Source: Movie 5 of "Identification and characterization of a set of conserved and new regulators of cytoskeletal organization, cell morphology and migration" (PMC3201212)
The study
The authors chose genes from a genome-wide RNAi morphology screen in Drosophila S2R+ cells, knocked down their human counterparts with siRNA, and tested cell shape, the cytoskeleton and migration in human cell lines.

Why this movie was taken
It is one of a set of scratch-wound movies, one per selected gene plus a non-targeting control. Here PC3 cells (a human prostate carcinoma line) were transfected in a 96-well plate with a pool of four siRNAs against FNBP3 (also called FBP11 or PRPF40A). After 72 h a scratch was made through the centre of the cell monolayer with a micropipette tip, the wells were washed, and imaging began. Single panel, phase contrast with a 10x objective, no fluorescent marker: grey levels show cell outlines and bodies, not any particular protein. The cell-free gap is the scratch, with cell layers on both sides. One image every 30 min for 16 h (32 frames in the file). No clock, label or scale bar is printed in the first and last frames.

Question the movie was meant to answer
How do cells treated with FNBP3 siRNA behave at the edges of a scratch wound over 16 h, in shape, contact with neighbours and movement?

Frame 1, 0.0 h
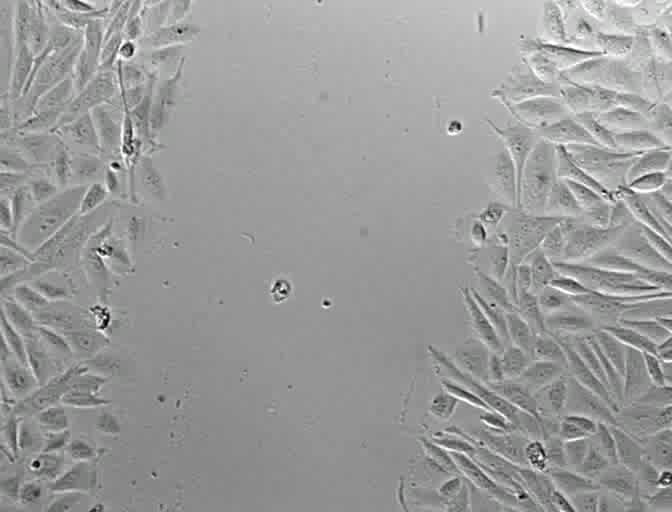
PC3 prostate carcinoma cells form two monolayers facing a freshly scraped strip of substrate. Losing neighbours on one side normally frees edge cells to polarise: Rac- and Arp2/3-driven actin assembly pushes a lamellipodium into the gap, new integrin adhesions give it grip, and myosin II contraction retracts the rear. Cadherin contacts determine whether cells advance as a sheet or singly. PC3 cells, from a bone metastasis, lack α-catenin, so their cadherins hold actin poorly; on flat substrates they keep no stable contacts and migrate as single cells [PMC3554680].

FNBP3/PRPF40A is known mainly as a U1 snRNP-associated splicing factor, though its WW domains can also bind proline-rich formins and it has been reported to bind N-WASP. Its depletion could therefore alter actin directly or through mis-spliced transcripts. The movie tests the outcome, not the route, and does not show how complete the knockdown is.

At the start the cells are attached and mostly still in contact, so they have survived 72 h of siRNA as a near-continuous layer. Many are spindle-shaped and locally aligned, others broad and flat; the control siRNA well starts with a similar mixture, so resting shape alone shows no obvious knockdown effect. Both margins are ragged. Some edge cells have thin, flat borders or narrow processes facing the gap, perhaps early protrusions or remnants of torn contacts. The few rounded, refractile bodies are probably detached or dying cells.

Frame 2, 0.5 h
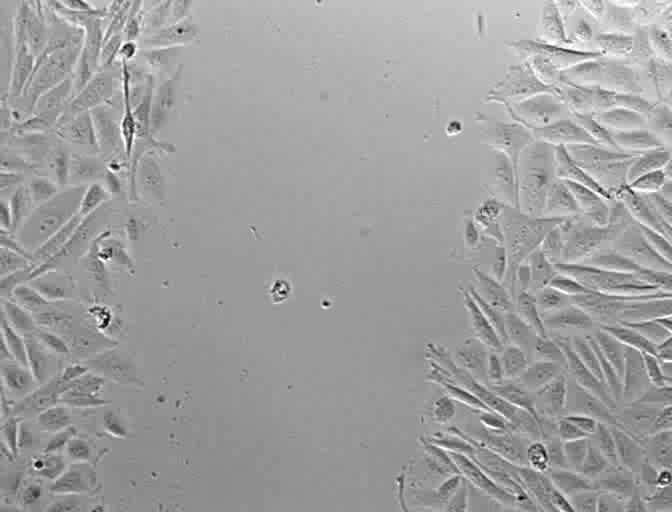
The edge cells have begun to protrude, but their bodies have barely moved, so the gap is essentially as wide as before. On the right margin, the cell that pointed a thin spike at the gap now has a broader, flatter front there, and a spindle cell above it has pushed its tip farther out. On the left margin, one cell extends a short process into the gap and another has a wider, thin skirt. Protrusion within 30 min fits local Rac- and Arp2/3-driven actin assembly at the freed side, so this knockdown has not abolished the first step, though its efficiency is unknown.

The cells act individually: neighbours differ in timing and direction, while cells behind the edge keep their shape and contacts. A compact, refractile oval cell at the right margin looks flatter and less bright, probably re-spreading after the scrape, so I would no longer group it with the dying cells.

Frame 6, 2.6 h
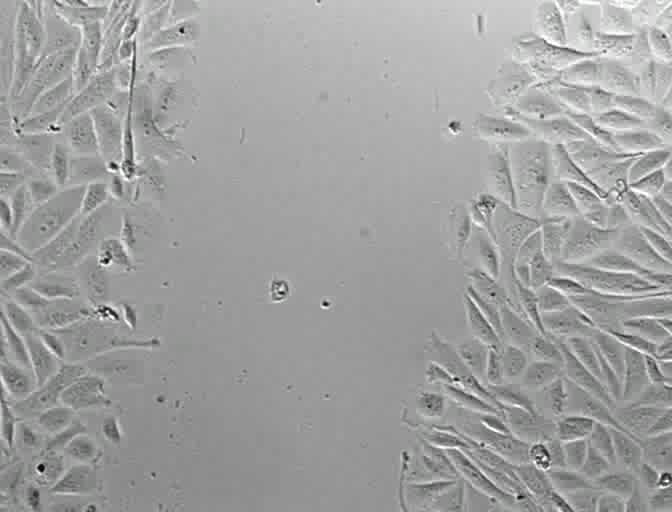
Edge cells have moved from first protrusion to polarising and, in a few cases, moving their bodies, while the gap has narrowed by only about a twentieth, unevenly. On the right margin, a flat cell became a compact spindle by about 2 h, its body now pointing into the gap. Farther down, a small oval cell has spread a thin, broad lamella. The spindle cell near the top has instead pulled its tip back and broadened, so early protrusions are not all stabilised, probably because some fail to build lasting adhesions.

On the left, one cell sends out a long, blunt-tipped process by about 2 h and still holds it at 2.6 h. Just inside that margin, a dense strand slides its granular body along the wound edge and draws out a thin, dark thread in the other direction. A living spindle cell with a stuck rear could do this, but the granular, refractile body fits a cell damaged by the scrape equally well, so I do not count it as migration. Cells behind the margin largely keep their contacts. In the control well the gap has also narrowed only a little by this time, so the slow start is not yet a difference.

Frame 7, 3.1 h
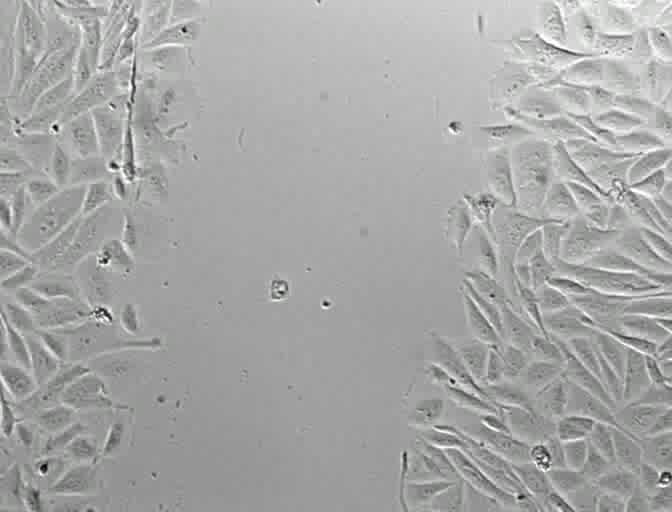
The edge cells are still cycling between spreading and narrowing, with small body movements and little net gap closure. On the right margin, the cell beside the dark, granular body opens a wider thin lamella toward the gap as its body edges outward, and the small oval cell farther down also shifts slightly outward behind its broad lamella. Above them, a broad-ended cell narrows to a pointed spindle, while the spindle cell near the top extends a fine process again. Such reversals probably reflect a shifting balance between actin-driven spreading, adhesion and myosin-driven retraction.

On the left, the long blunt process has hardly changed in length, so it is probably adherent, but the body has not followed. Lower down, a small cell elongates and spreads a thin skirt gapward, and a neighbour extends a fine process. The dense strand just inside the margin has stopped sliding: its granular body holds its place and its thread becomes kinked and beaded, which favours a failing cell over a migrating one. Deeper cells largely keep their contacts, so advance remains individual, and its link to FNBP3 loss is not yet clear.

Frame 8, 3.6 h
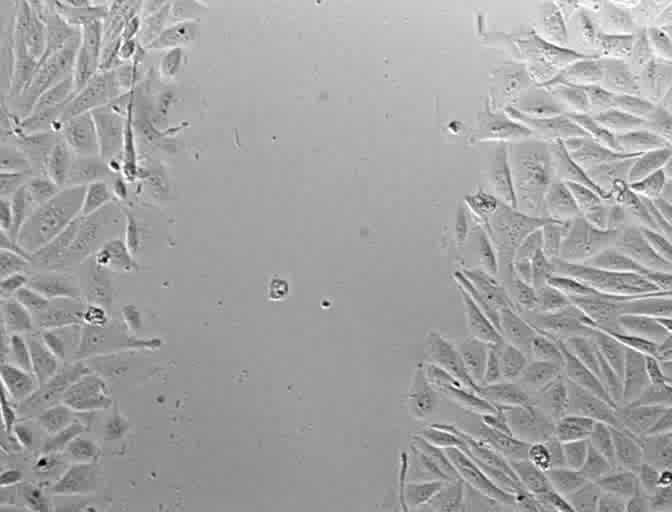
The edge cells are still exchanging one shape for another, and the gap barely narrows. On the right margin, the cell that had narrowed to a pointed spindle re-spreads into a broader fan with a straight, taut-looking lower border, while the spindle cell near the top draws out a longer fine process. A slender spindle below the granular body advances its tip slightly. Meanwhile the cell beside that body draws in its lamella, and the small oval cell farther down narrows and lengthens along the margin. Neighbours in opposite phases suggest that each cell sets its own balance of actin protrusion, adhesion and contraction.

On the left, the long process keeps its tip in place while its base widens into a taper. Probably the tip is anchored and cytoplasm is starting to move into the process, the first hint that the body may follow. The dense strand inside the margin stays where it was and its thread thins further, in keeping with a dying cell. Near the top, a flat cell becomes a compact oval, possibly contracting. None of this yet distinguishes a knockdown effect.

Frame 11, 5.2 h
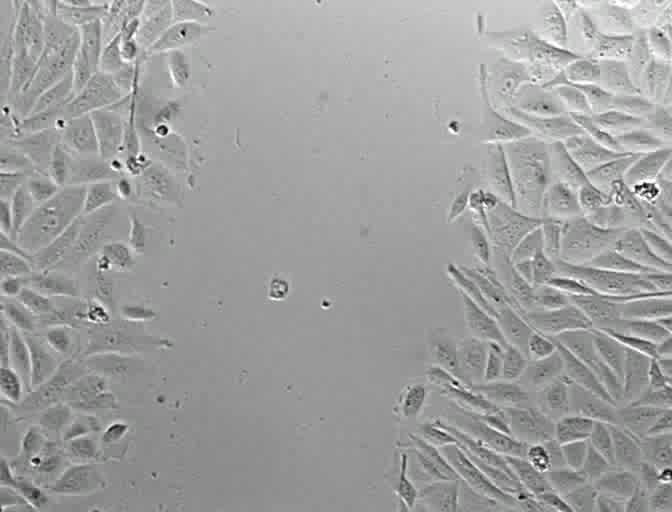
Some edge cells on the left are now turning protrusion into movement. The cell with the long process moves its body gapward at a similar pace to its tip, while the process base fills into a broad wedge. That supports the earlier guess that the body would follow, probably because the front grips while myosin II helps pull the rear forward. Just above it, a small cell swings from parallel with the margin to pointing into the gap within 30 min, then holds that axis. Nearer the top, a branched process gives way to a broad, thin lamella.

Elsewhere, cells contract: the small oval cell on the right rounds up by about 4.1 h, keeping a thin gapward border, and a lower-left cell goes from spindle to compact diamond. Others seem to die. The dense strand inside the left margin breaks into refractile beads by 4.1 h, leaving its thread, and a small refractile sphere appears on a flat cell nearby, either a dead cell or settled debris. Behind the right margin, a granular, blebbed clump takes the place of an intact cell between 4.1 and 4.6 h, probably by apoptosis. Closure remains slight and cell-by-cell.

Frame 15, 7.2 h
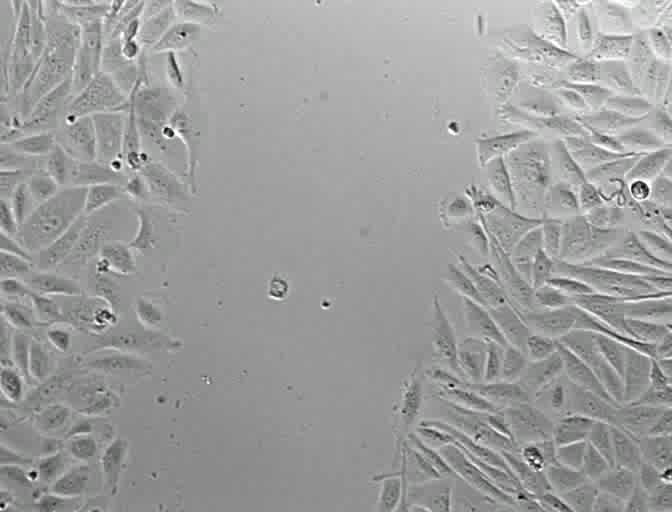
Edge cells keep reversing between narrow and spread shapes, so protrusion still yields little net closure. On the right margin, the cell beside the granular body changes from a spindle to a compact body behind a broad, irregular lamella by 6.2 h and keeps it, probably through renewed Arp2/3-driven actin assembly. Just above, a spike-tipped cell opens into a fan between 6.7 and 7.2 h, while cells nearer the top draw their borders back, cancelling some of the advance. Lower down, a flat cell draws out a long point along the margin, and the rounded oval cell re-elongates the same way, so its contraction was reversible.

On the left, the cell with the long process gains only slightly, suggesting that its earlier advance has slowed. The lower diamond-shaped cell re-spreads and lengthens along the wound edge.

Deeper on the right, a granular refractile body becomes a smooth sphere by 6.2 h, fitting a dying cell after blebbing better than debris. A knockdown effect remains untested.

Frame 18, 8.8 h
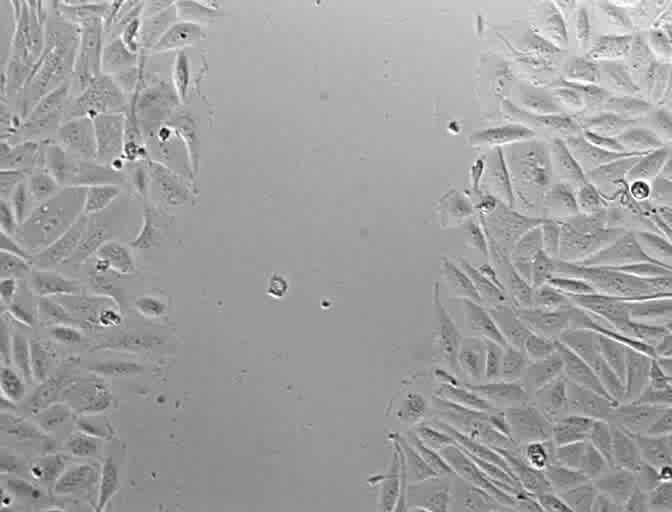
Edge cells are still switching between spread and narrow states within 30 to 60 min, and the gap hardly changes. On the right margin, the cell with the straight lower border collapses its fan into a dense, narrow body by 7.7 h, then settles as a smooth spindle pointing into the gap. Probably myosin-driven contraction outpaced adhesion at the fan's corners. The once-rounded oval cell lower down does the reverse: stretched along the margin at 7.2 h, it gathers its body and opens a broad, thin gapward lamella that persists to 8.8 h. That re-orientation suggests the knockdown leaves cells able to rebuild a front, although its efficiency is unknown.

On the left, a dense spindle near the top flattens by 7.7 h, then narrows again behind a thin, irregular lamella. Lower down, a tapered process loses its distinct tip after 7.7 h, leaving a broader thin edge.

A beaded strand beside the granular body lengthens by 7.7 h, then shortens into a club, possibly a recoiling retraction fibre or dying-cell remnant.

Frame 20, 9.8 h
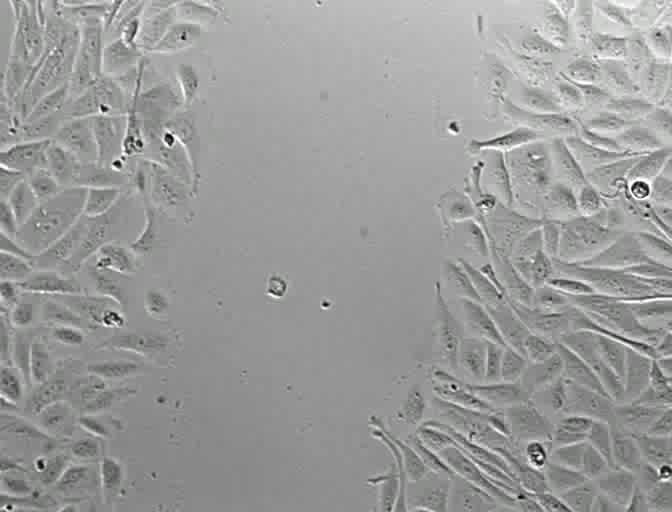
The edge cells are still remodelling faster than they advance, so new fronts weaken within an hour and the gap hardly narrows. On the right margin, the once-rounded oval cell keeps its broad gapward lamella to 9.3 h, then narrows by 9.8 h with only a faint rim of that lamella left. Its rebuilt front is therefore fading, probably because adhesions fail to hold it against contraction. The spindle near the granular body flattens by 9.3 h, then becomes denser behind a splayed, blunt tip, as if contracting against an anchored front.

Lower down is a rare protrusion sustained through both intervals: a curved process beside a slender margin cell lengthens steadily into the gap and has two tips by 9.8 h. The shorter tip ends the slender cell; the longer one lines up with a triangular cell just behind, so two cells probably protrude side by side.

On the left, the dense spindle near the top flattens and widens, and the small isolated oval cell goes from elongated to rounder and less refractile, probably spreading. A long cell at the lower edge shortens into a compact block after 9.3 h. Deeper cells largely keep their contacts.

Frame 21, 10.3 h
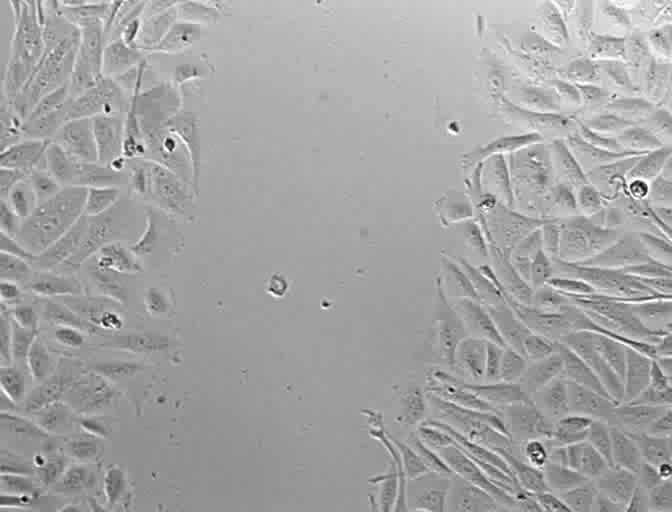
Edge cells are still re-forming their fronts one by one, with only slight gains into the gap. On the left, the cell near the top changes from a spindle lying along the margin to a shorter body with a thin border facing the wound, so it has re-oriented within 30 min. The compact block at the lower edge regains a thin skirt, and a granular cell above it spreads broad and flat. Local actin assembly probably drives both, so their contracted states appear reversible.

On the right, the dense spindle near the granular body flattens and bows while its splayed front holds its position. Probably the front stayed anchored as cortical tension eased. Its rounded neighbour below becomes angular without advancing. Lower down, the two processes now behave differently: the slender cell's tip stays where it was, while the longer process, probably from the triangular cell behind it, pushes farther into the gap and splays its end. A neighbour's flank may serve as its guide.

Deeper cells mostly keep their contacts. These fronts show that protrusion persists, but not whether knockdown alters its rate or stability.

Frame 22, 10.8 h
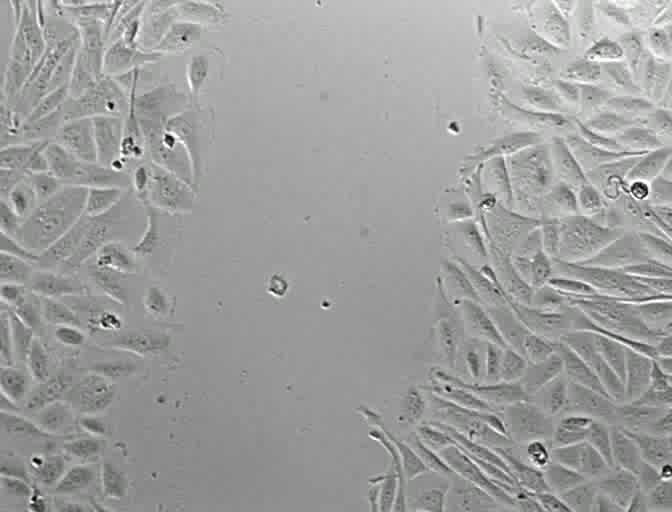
The edge cells are still trading spread for contracted states, with no clear gain into the gap. On the left, the re-oriented cell near the top swings back to lie along the margin within 30 min, drawing out a tail but holding a broad, thin lamella toward the wound. Its gapward front therefore persists while its long axis turns, so body orientation alone is a poor guide to where it protrudes. Lower down, the cell with the long process loses much of its thin front, probably because adhesions there failed, and a small cell just behind the margin condenses into a sharp, dense oval.

On the right, the bowed spindle widens further and its angular neighbour flattens, consistent with easing cortical tension. The process that probably belongs to the triangular cell loses its splay and keeps lengthening, somewhat more slowly, past the slender cell's fixed tip. A deeper cell becomes compact and refractile; contraction or early mitotic rounding could explain it. A knockdown effect still cannot be assigned from these shape changes.

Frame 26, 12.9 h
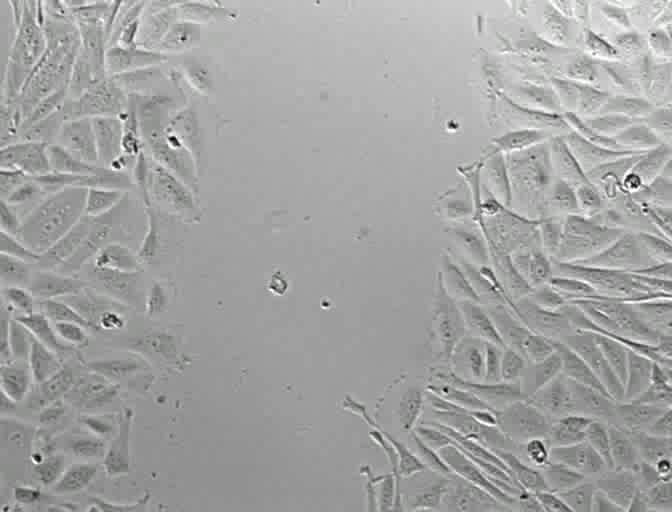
The edge cells still cycle between spreading and contracting, with one sustained gain. On the right margin, the process probably sent out by the triangular cell lengthens until about 11.9 h, then holds a forked tip well beyond its neighbours to 12.9 h, while the slender cell alongside gains nothing. Near it, the once-rounded oval cell spreads a broad thin lamella by 11.4 h, collapses into a dense, round body at 11.9 h, and has the lamella back by 12.4 h, a full cycle in about an hour. Above the granular body, a spindle's ragged front retracts to a blunt edge by 12.4 h; the narrow process below then sharpens to a forked tip, probably held at a few adhesions while contraction clears the membrane between.

On the left, the top cell rounds, narrows to a dense wedge by 12.4 h, then flattens obliquely. Lower down, a long cell spreads a ragged front gapward.

Deeper on the right, a refractile sphere blebs abruptly at 12.4 h, then shrinks, probably dying. The compact cell noted at 10.8 h elongates without dividing, favouring contraction over mitosis.

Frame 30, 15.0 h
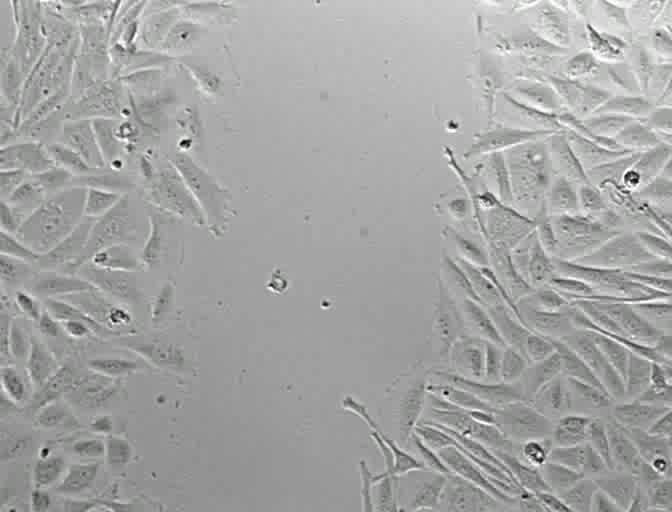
The clearest migration is now on the left margin, where one edge cell slides obliquely past its neighbour into the gap. A small lip appears at its front by 13.4 h, widens into a ragged lamella by 14.5 h and is farther out at 15.0 h, while the cell body follows and the two cells stay side by side along a sharp shared border. Persistent Rac- and Arp2/3-driven protrusion with enough adhesion to hold it probably explains this, so some knockdown-treated cells can sustain directed movement for about 2 h.

Others do not: the small isolated oval cell opens a broad lamella by 13.9 h, loses it by 14.5 h and ends as a spindle. The tapered cell below rounds into a compact block by 14.5 h.

On the right, the forked tip near the granular body resolves into one longer process by 15.0 h, probably as one branch releases. Lower down, the long process beside the slender cell is still stalled, its tip holding position. The gap remains about three quarters of its starting width. By this stage the control well has closed most of its gap, its cells crossing singly, so sustained migration of this kind is much rarer here than in that one control well.

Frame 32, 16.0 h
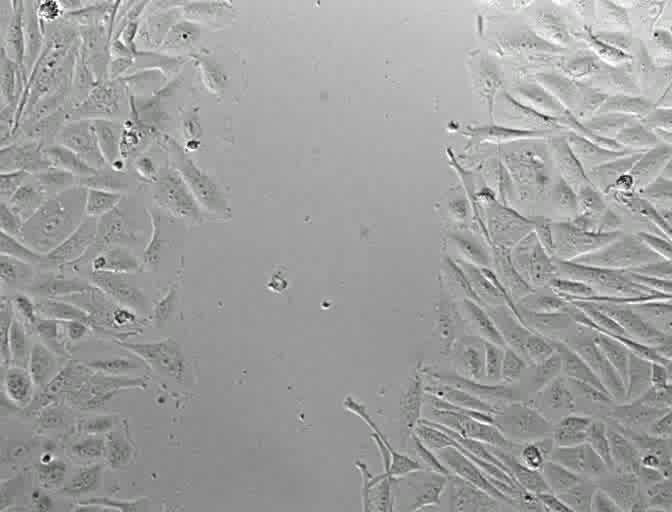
The edge cells finish the 16 h as they have spent most of it, exchanging spread and contracted states while the gap stays wide open. On the right margin, the spindle above the granular body contracts from a broad, oblique wedge into a dense, straight, blunt-ended rod by 15.5 h, then splays fine projections gapward by 16.0 h; actin-driven protrusion probably resumes after a burst of myosin tension. Lower down, the once-rounded oval cell lengthens along the margin behind a faint, broad border, while the long process beside the slender cell holds without advancing, so it is probably still anchored.

On the left, the cell that slid past its neighbour stops advancing: its ragged leading tip withdraws to a shorter, smoother border, though the pair stay in contact. The cell near the top contracts into a thin, refractile crescent at 15.5 h and partly re-flattens by 16.0 h. Lower down, a flat granular cell sends a new blunt process gapward.

These FNBP3 siRNA-treated cells can protrude, re-orient and move, but rarely sustain advance: the gap has lost about a quarter of its area. In the control siRNA well most of the gap is filled by then, largely by cells that left the margin singly. The knockdown therefore probably slows closure, though one well of each cannot prove it.

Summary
A scratch removes neighbours from one side of the edge cells. They normally respond with actin-driven protrusion, adhesion to the exposed substrate and contraction that brings the body forward. These FNBP3 siRNA-treated PC3 cells protruded by 0.5 h and began re-orienting by 2.6 h, but each cell worked on its own schedule. Most edge cells spread a lamella, narrowed or contracted, then spread again, often within 30 to 60 min. Probably adhesions often failed to hold new fronts against myosin tension.

A few advances lasted longer. A left-margin cell extended a process by about 2 h, and its body followed by 5.2 h. Another slid past its neighbour between 13.4 and 15.0 h. On the right, a long process, probably from a triangular cell running alongside a slender one, lengthened from about 9 h to 12 h, then stalled. Deeper cells mostly kept their shapes and contacts. Small gains added up to a gap about a quarter smaller at 16 h. In the control siRNA well of the same set, the gap shrank by two thirds to four fifths, as cells left both margins and crossed singly.

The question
The movie and its control largely answer how the cells behave. The treated edge cells varied from spindles to broad, flat cells and switched between these shapes (3.1, 8.8, 10.8 h). They mostly kept contact with the layer behind while protruding individually. Movement was slow, poorly sustained and variably directed, leaving the wound open (0.0 versus 16.0 h). Control cells began with a similar mix of shapes but soon dispersed from the edge, and their layer rearranged much faster. FNBP3 siRNA thus probably reduces net migration and scattering rather than protrusion as such. Proof is missing: one well each, a differently angled control scratch and no knockdown measure. Gaps in the FMNL3, ZRANB1 and FAM40B siRNA wells also closed less than the control's (by about 20, 40 and 40%), so slow closure is not specific to FNBP3 in this set. Sampling every 30 min misses fast protrusion cycles.

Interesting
1. Treated cells stayed in the layer while control cells left it. PC3 cells lack α-catenin and normally migrate singly on flat substrates [PMC3554680], so staying put is the more surprising behaviour. Stronger contacts or simply weaker motility could explain it. I am fairly sure of the contrast between these wells, not of the cause. Tracking sparse, isolated cells with single siRNAs and a resistant rescue would separate the two.

2. Fronts repeatedly collapsed and reformed; the oval cell did so within about an hour (11.4 to 12.4 h), and one cell turned its body while keeping a gapward lamella (10.8 h). Adhesion lifetime, rather than protrusion itself, may limit closure. I am confident of the cycling, not the mechanism. Paxillin imaging and kymographs at 10 s intervals in control and knockdown, with graded ROCK inhibition, would test it.

3. A few cells blebbed or broke up (4.1, 4.6, 12.4 h), and I identified no certain division. The control well held more rounded, refractile cells late on, so this movie gives no sign that FNBP3 loss raises cell death; it may instead lower the number of cells that round up. Confidence is low. A caspase reporter and H2B-labelled division counts would tell.

